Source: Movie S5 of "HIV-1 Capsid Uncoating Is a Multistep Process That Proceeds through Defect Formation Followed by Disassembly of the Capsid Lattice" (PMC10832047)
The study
The authors label single HIV-1 cores with two fluorescent markers and follow them in vitro and in living cells to study how, where and when the capsid comes apart.

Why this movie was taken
It tests whether cores in the nucleus hold a releasable pool of the content marker. GHOST-SNAP-lamin cells (human osteosarcoma GHOST(3) cells expressing SNAP-Lamin B1) were infected with double-labelled, VSV-G pseudotyped virus and given 10 µM PF74, a capsid-binding drug, at 3 h post infection. CA* is capsid protein click-labelled with SiR-tetrazine; iYFP is a fluid-phase marker trapped inside the core. Blue outlines appear to be SNAP-Lamin (nuclear envelope); green is probably iYFP and red CA*, but the colours are not stated in the text. Single panel, live confocal; the arrowhead probably marks the particle of interest. Frames are about 2 min apart; the printed clock runs from -2.07 to 18.63, probably minutes, with zero possibly PF74 addition (not stated). Scale bar 5 µm.

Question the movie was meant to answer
Do the two signals of a nuclear core change after PF74 is added, and if so when?

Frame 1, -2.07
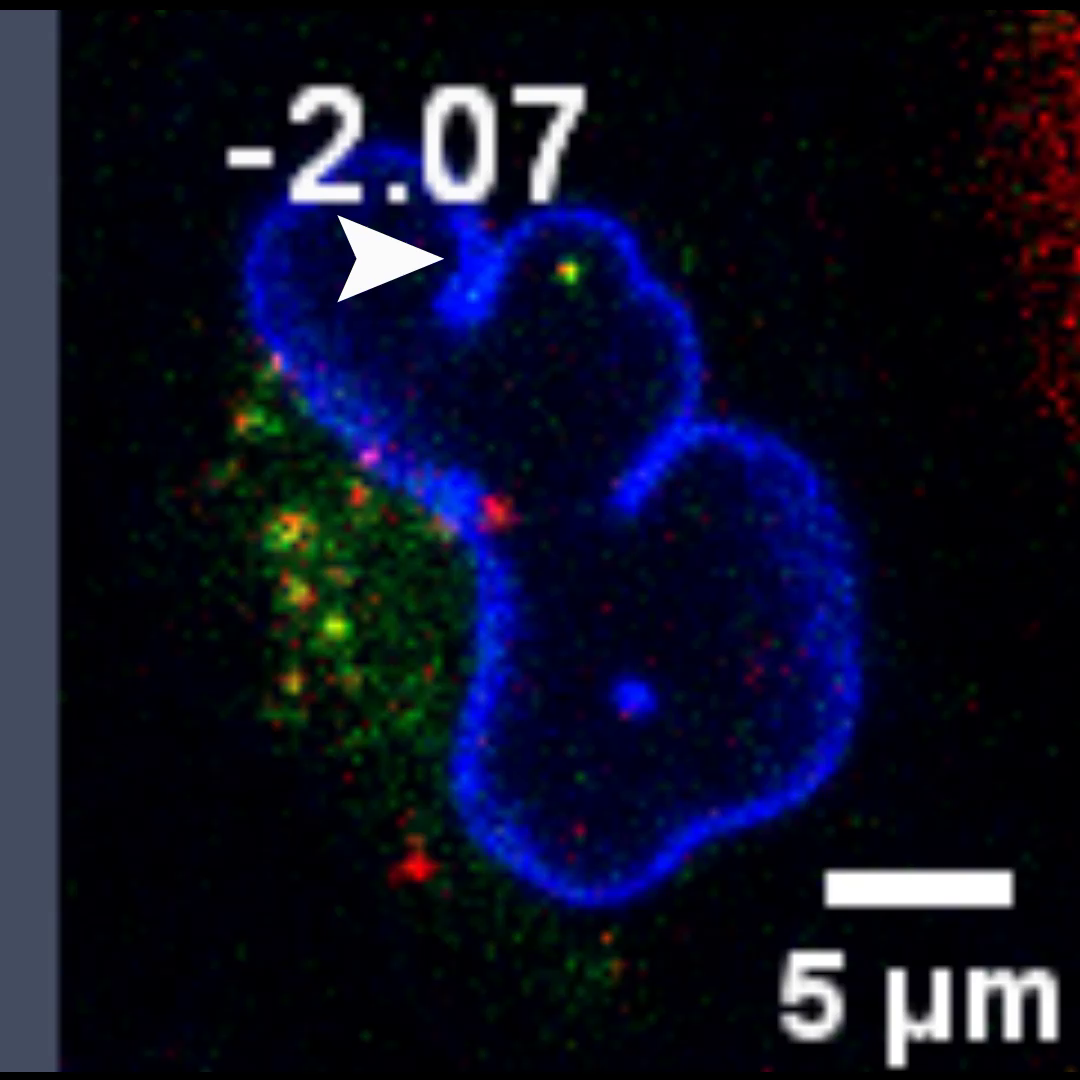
HIV-1 carries its RNA genome and reverse transcriptase inside a cone of roughly 1,500 capsid proteins, and other work shows that intact or nearly intact cores can pass through nuclear pores before uncoating. Here CA* reports the shell, while iYFP, too large to slip through the small pores of an intact lattice, reports whether that shell remains sealed; the channels are assigned from the authors' companion movie of cores carrying CA* alone. PF74 binds a pocket between neighbouring capsid subunits, the same one used by the host factors Nup153 and CPSF6. In vitro it speeds opening of the capsid but stabilises the lattice that remains [PMC6039174], so loss of iYFP and loss of CA* would mean different things: leakage versus disassembly.

Just before the clock's zero, probably before the drug, one core lies within the upper lobe of a deeply folded, lamin-bounded nucleus, clear of the envelope in this optical section. It holds both CA* and iYFP, so it probably entered with its content still enclosed. An iYFP-rich particle with little CA* sits at the inner edge of the envelope near the nuclear waist; it may be a poorly CA*-labelled core or an unfused virion overlapping the envelope. The many double-labelled puncta in the neighbouring cytoplasm are probably virions in endosomes, the VSV-G entry route, and the diffuse signal around them, in the CA* channel, is probably residual SiR dye or autofluorescence.

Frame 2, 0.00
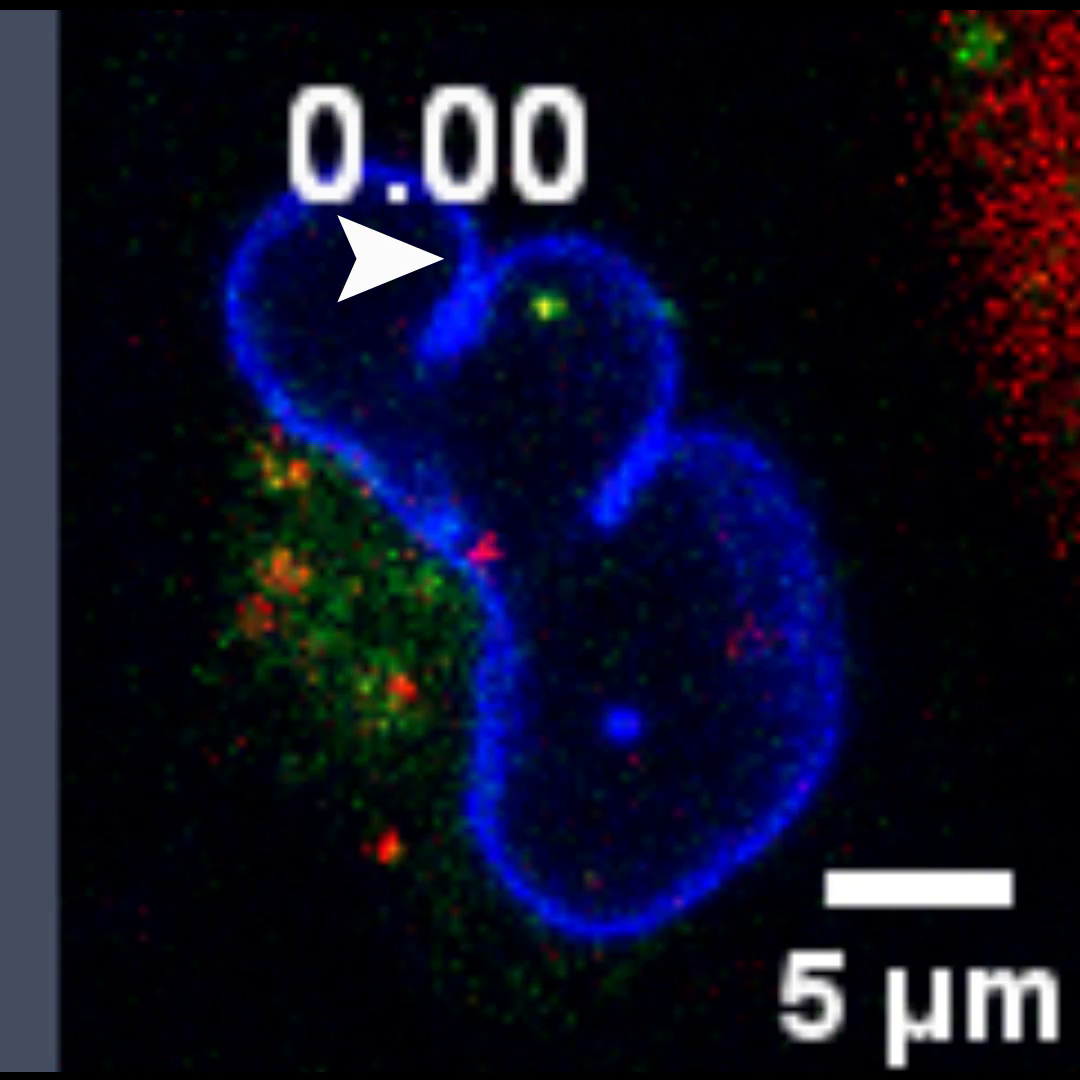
The nuclear core is still sealed at the clock's zero: iYFP remains concentrated in one spot together with CA*, at the same strength as before, so the capsid has not yet opened enough to empty its content. CA* reads somewhat higher, but one frame's change of this size is within noise or focus. If zero marks PF74 addition, this is effectively the baseline, before the drug could have diffused in and acted.

The core, the waist particle and the intranuclear lamin spot all shift with the nucleus. The core moves about 1.1 µm, but only about 0.4 µm of that is relative to its lobe. It is probably confined by chromatin or by partners such as CPSF6, which holds nuclear capsids in other studies. The waist particle keeps iYFP and still lacks clear CA*. The cytoplasmic puncta have rearranged, as expected of endosome traffic, though a slight focus change could contribute.

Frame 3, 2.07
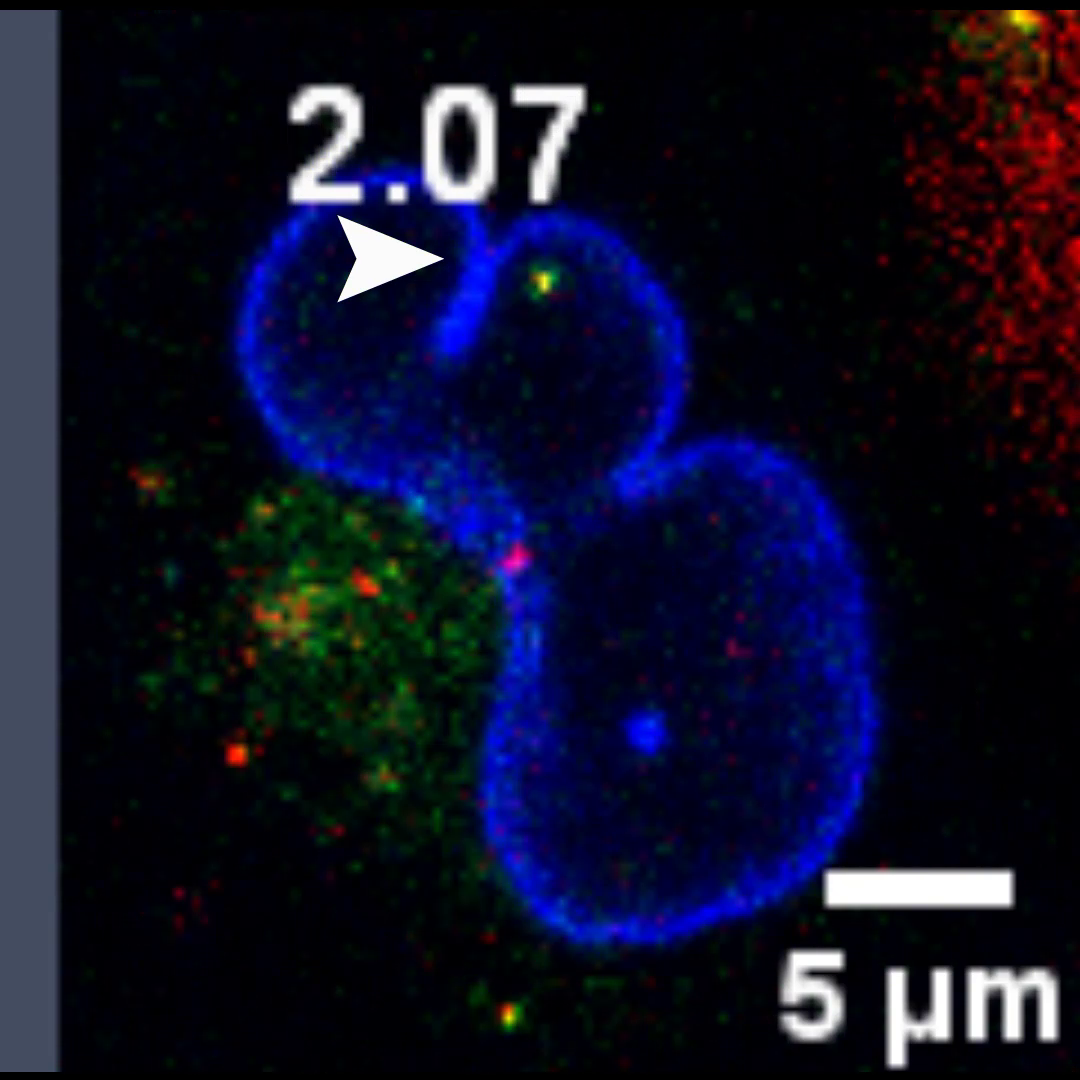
The nuclear core has kept its content through the first two minutes past zero: iYFP and CA* still share one compact spot in the upper lobe. If PF74 went in at zero, it has not yet opened the lattice enough to empty the core. The drug may still be mixing and entering the cell, or the bound lattice may resist for a while before it fails; one frame cannot separate these. The core moved about 0.7 µm, partly with its lobe, and remains near the same place within it, so it is still confined.

The nucleus itself has reshaped, with the fold beside the waist shallower and the lobes tilted, probably from cytoskeletal forces, with some focus change. The waist particle keeps its iYFP and still lacks clear CA*, but it now overlaps the lamin. Its earlier placement at the inner edge is therefore less certain: it could be at the envelope itself. Cytoplasmic puncta have rearranged again, so their individual signals cannot be followed.

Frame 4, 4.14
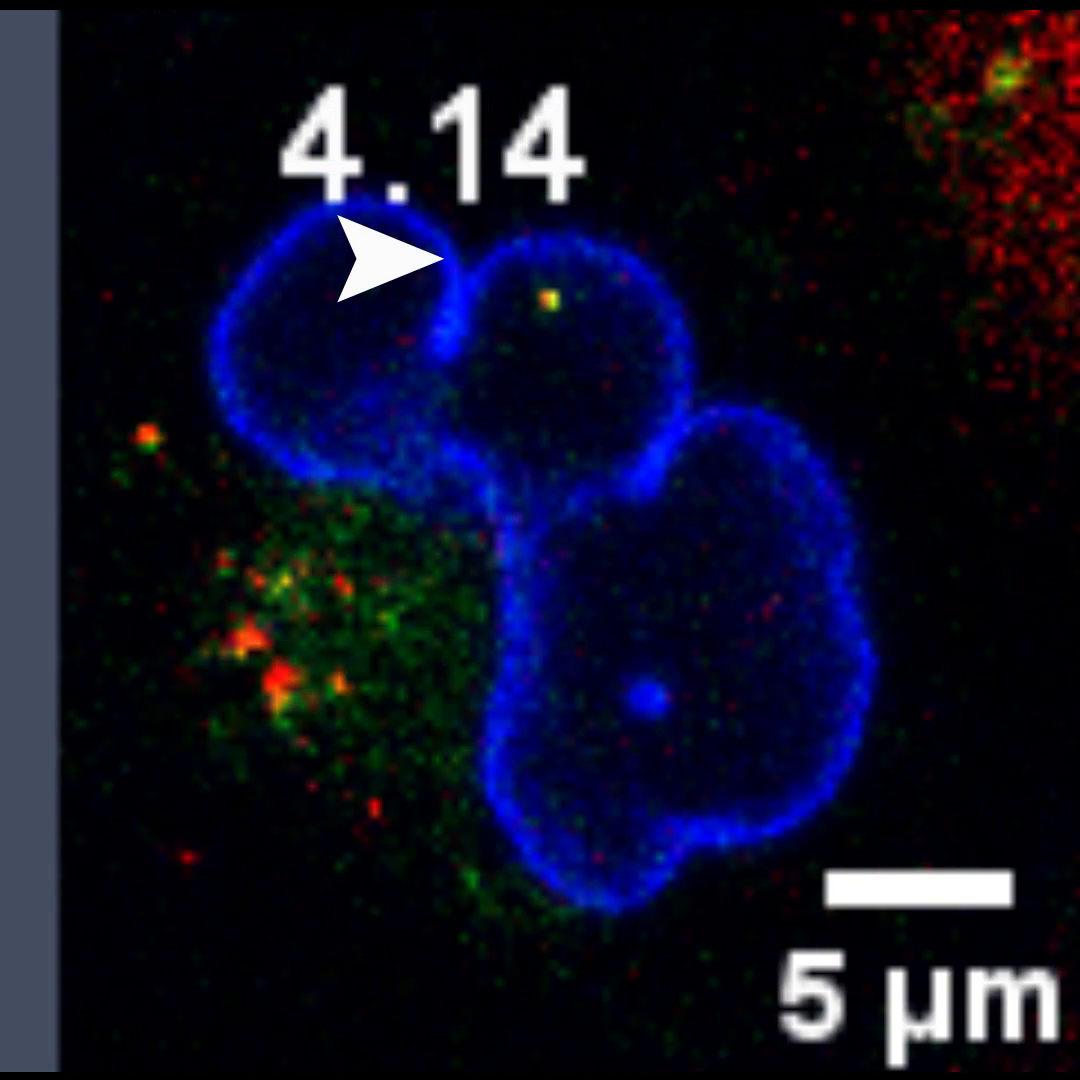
The nuclear core still holds iYFP about four minutes past zero, so its lattice has not opened enough to empty it. iYFP and CA* remain together in one compact spot. iYFP is at least as strong as before, so there is no sign of leakage; the CA* spot is tighter and somewhat dimmer, a change that a small focus shift or noise could produce in one frame. The core moved about 0.6 µm and stays near the middle of its lobe, as expected if surrounding chromatin or bound partners restrict it.

The iYFP-rich waist particle is no longer visible. It could have released its content, but the envelope there has also changed shape and the lower lobe has a new indentation, so the particle may simply have left the optical section. The persistent nuclear core and the bright cytoplasmic puncta argue against a general loss of iYFP signal. Whether the waist particle reappears will help decide.

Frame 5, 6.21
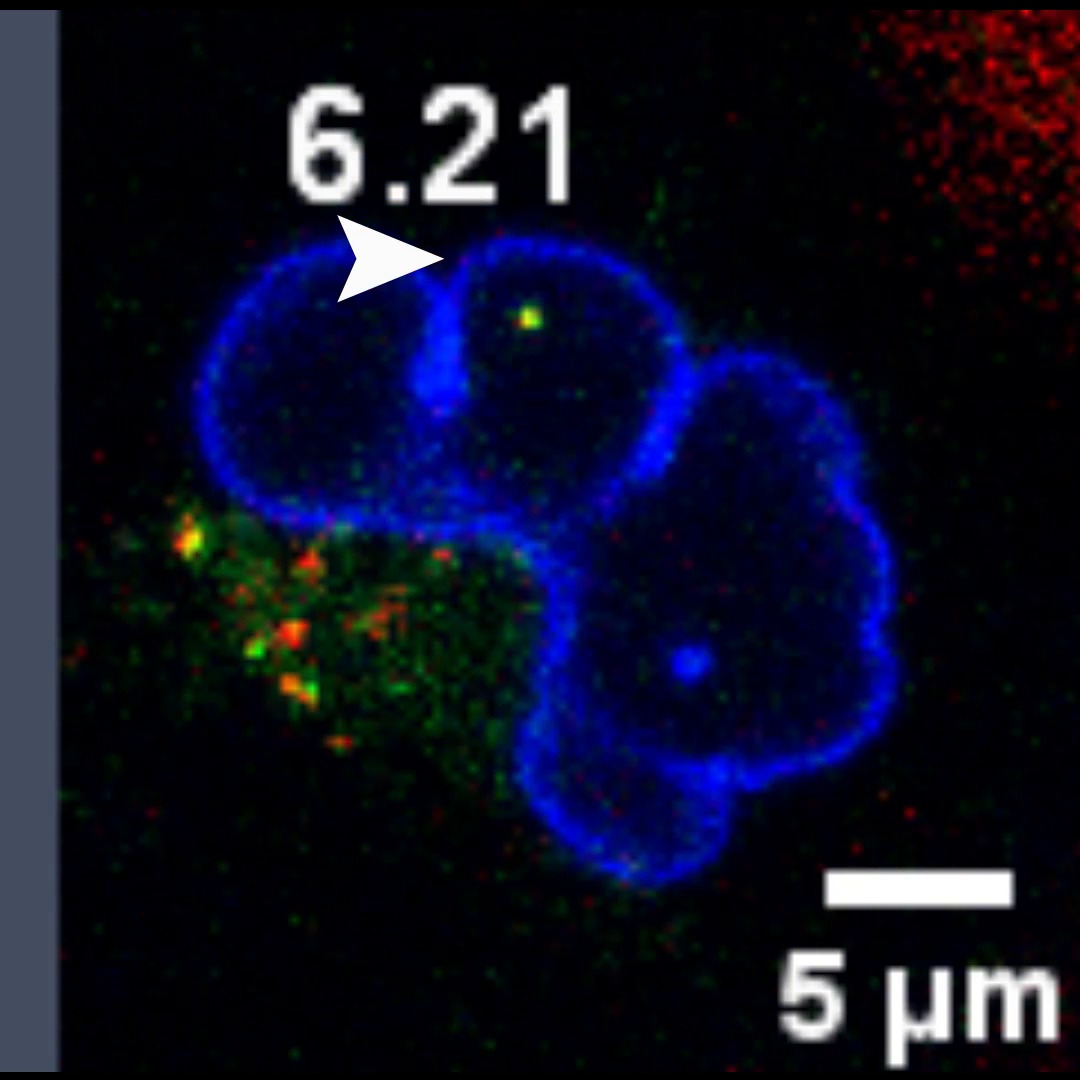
The nuclear core is still closed enough to hold its content about six minutes past zero. iYFP remains compact and as strong as at any earlier time, and CA* is back at its earlier level, so the dip at 4.14 was probably noise or focus. The brightest part of the spot is close to the top of the display range, so a slight leak could go unseen. If PF74 was added at zero, the core is resisting it or has not yet been exposed for long enough.

The nucleus is bending and folding rather than moving as a rigid body: the lower-lobe indentation has deepened into a bulge, and the intranuclear lamin spot has moved about 1.5 µm toward the upper lobes. The core shifted about 0.8 µm in a different direction and stays well inside its own lobe, which fits local confinement. The waist particle has not reappeared, but this reshaping keeps loss from the optical section as likely as loss of its iYFP. Some cytoplasmic puncta show CA* beside iYFP, which could be neighbouring particles or movement between channel scans.

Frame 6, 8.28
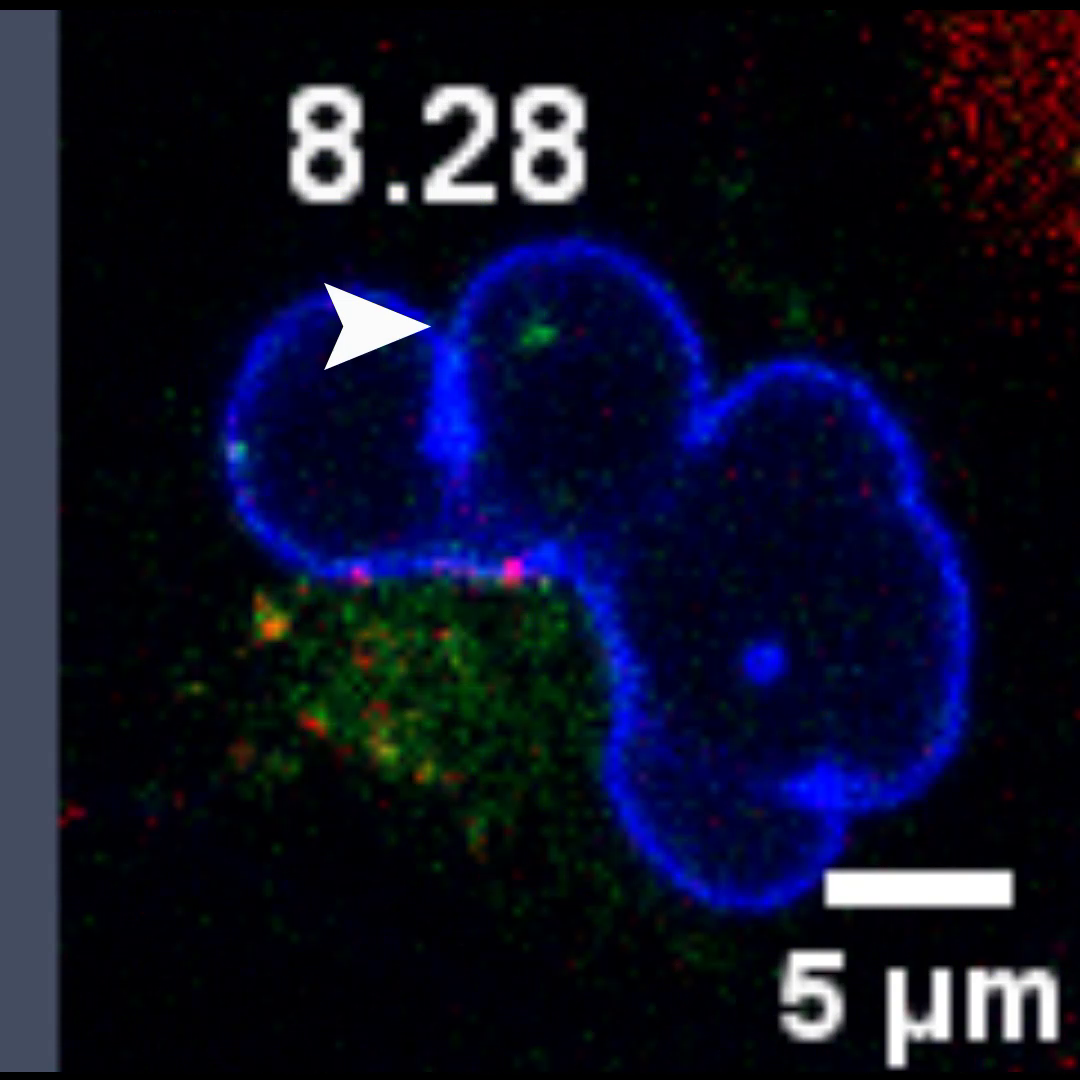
The nuclear core has changed for the first time: iYFP has dropped to background in the marked spot, while CA* persists, somewhat dimmer and spread over about 1 µm. If this lasts, PF74 has probably opened a gap in the lattice that let the fluid-phase iYFP escape between 6.21 and 8.28, with most of the shell left standing. This is the leak-first order expected if rupture comes before disassembly. In HeLa cells given the same dose, nuclear cores lost a comparable content marker about 4 to 8 minutes after the drug [PMC13223229], which fits if zero is the addition. A focus change, with the nucleus reshaping again, could blur CA*, but it would not readily erase one marker and spare most of the other. The next frame will test this.

iYFP still marks cytoplasmic puncta and spots overlapping the lamin, so the loss is not general. The brightest of these lies near the waist; it could be the missing particle back in the section or a different particle at the envelope. A faint CA* spot with little iYFP also appears at the neighbouring lobe's rim.

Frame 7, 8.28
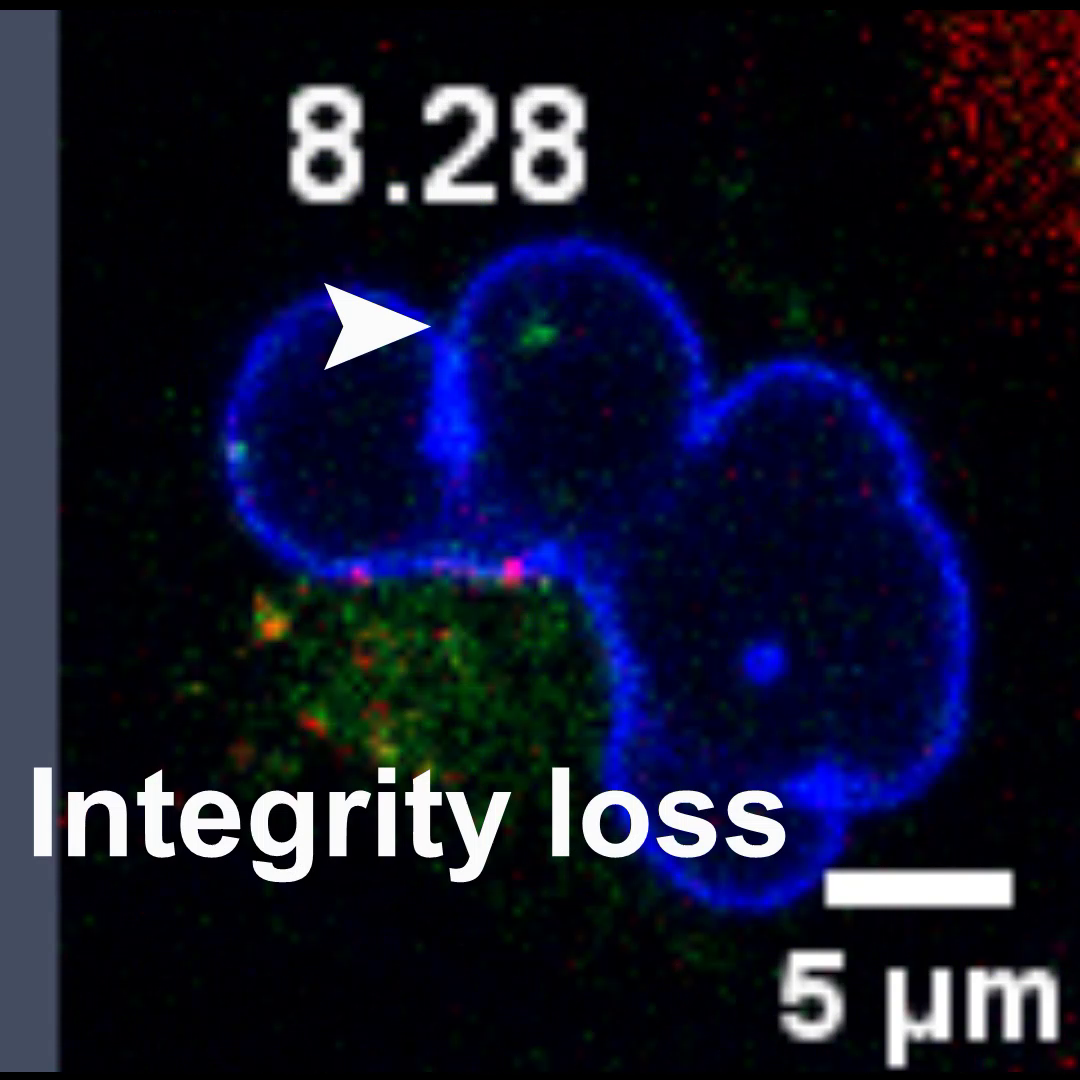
The system has not moved on: this is the same 8.28 time point held, with the authors' label "Integrity loss" added. It therefore cannot confirm that the core's change lasts, but the authors evidently read it as the capsid opening, about eight minutes after zero.

That reading fits the two markers. The shell has lost the seal that kept fluid-phase iYFP in, while enough lattice remains to carry a clear CA* spot. The gap need not be large: loss of a few subunits could let a small protein out, and iYFP would then leave far faster than one two-minute interval can resolve. The label reports lost enclosure, not the size or place of the hole, and nothing here shows that PF74 rather than chance opened this particular core.

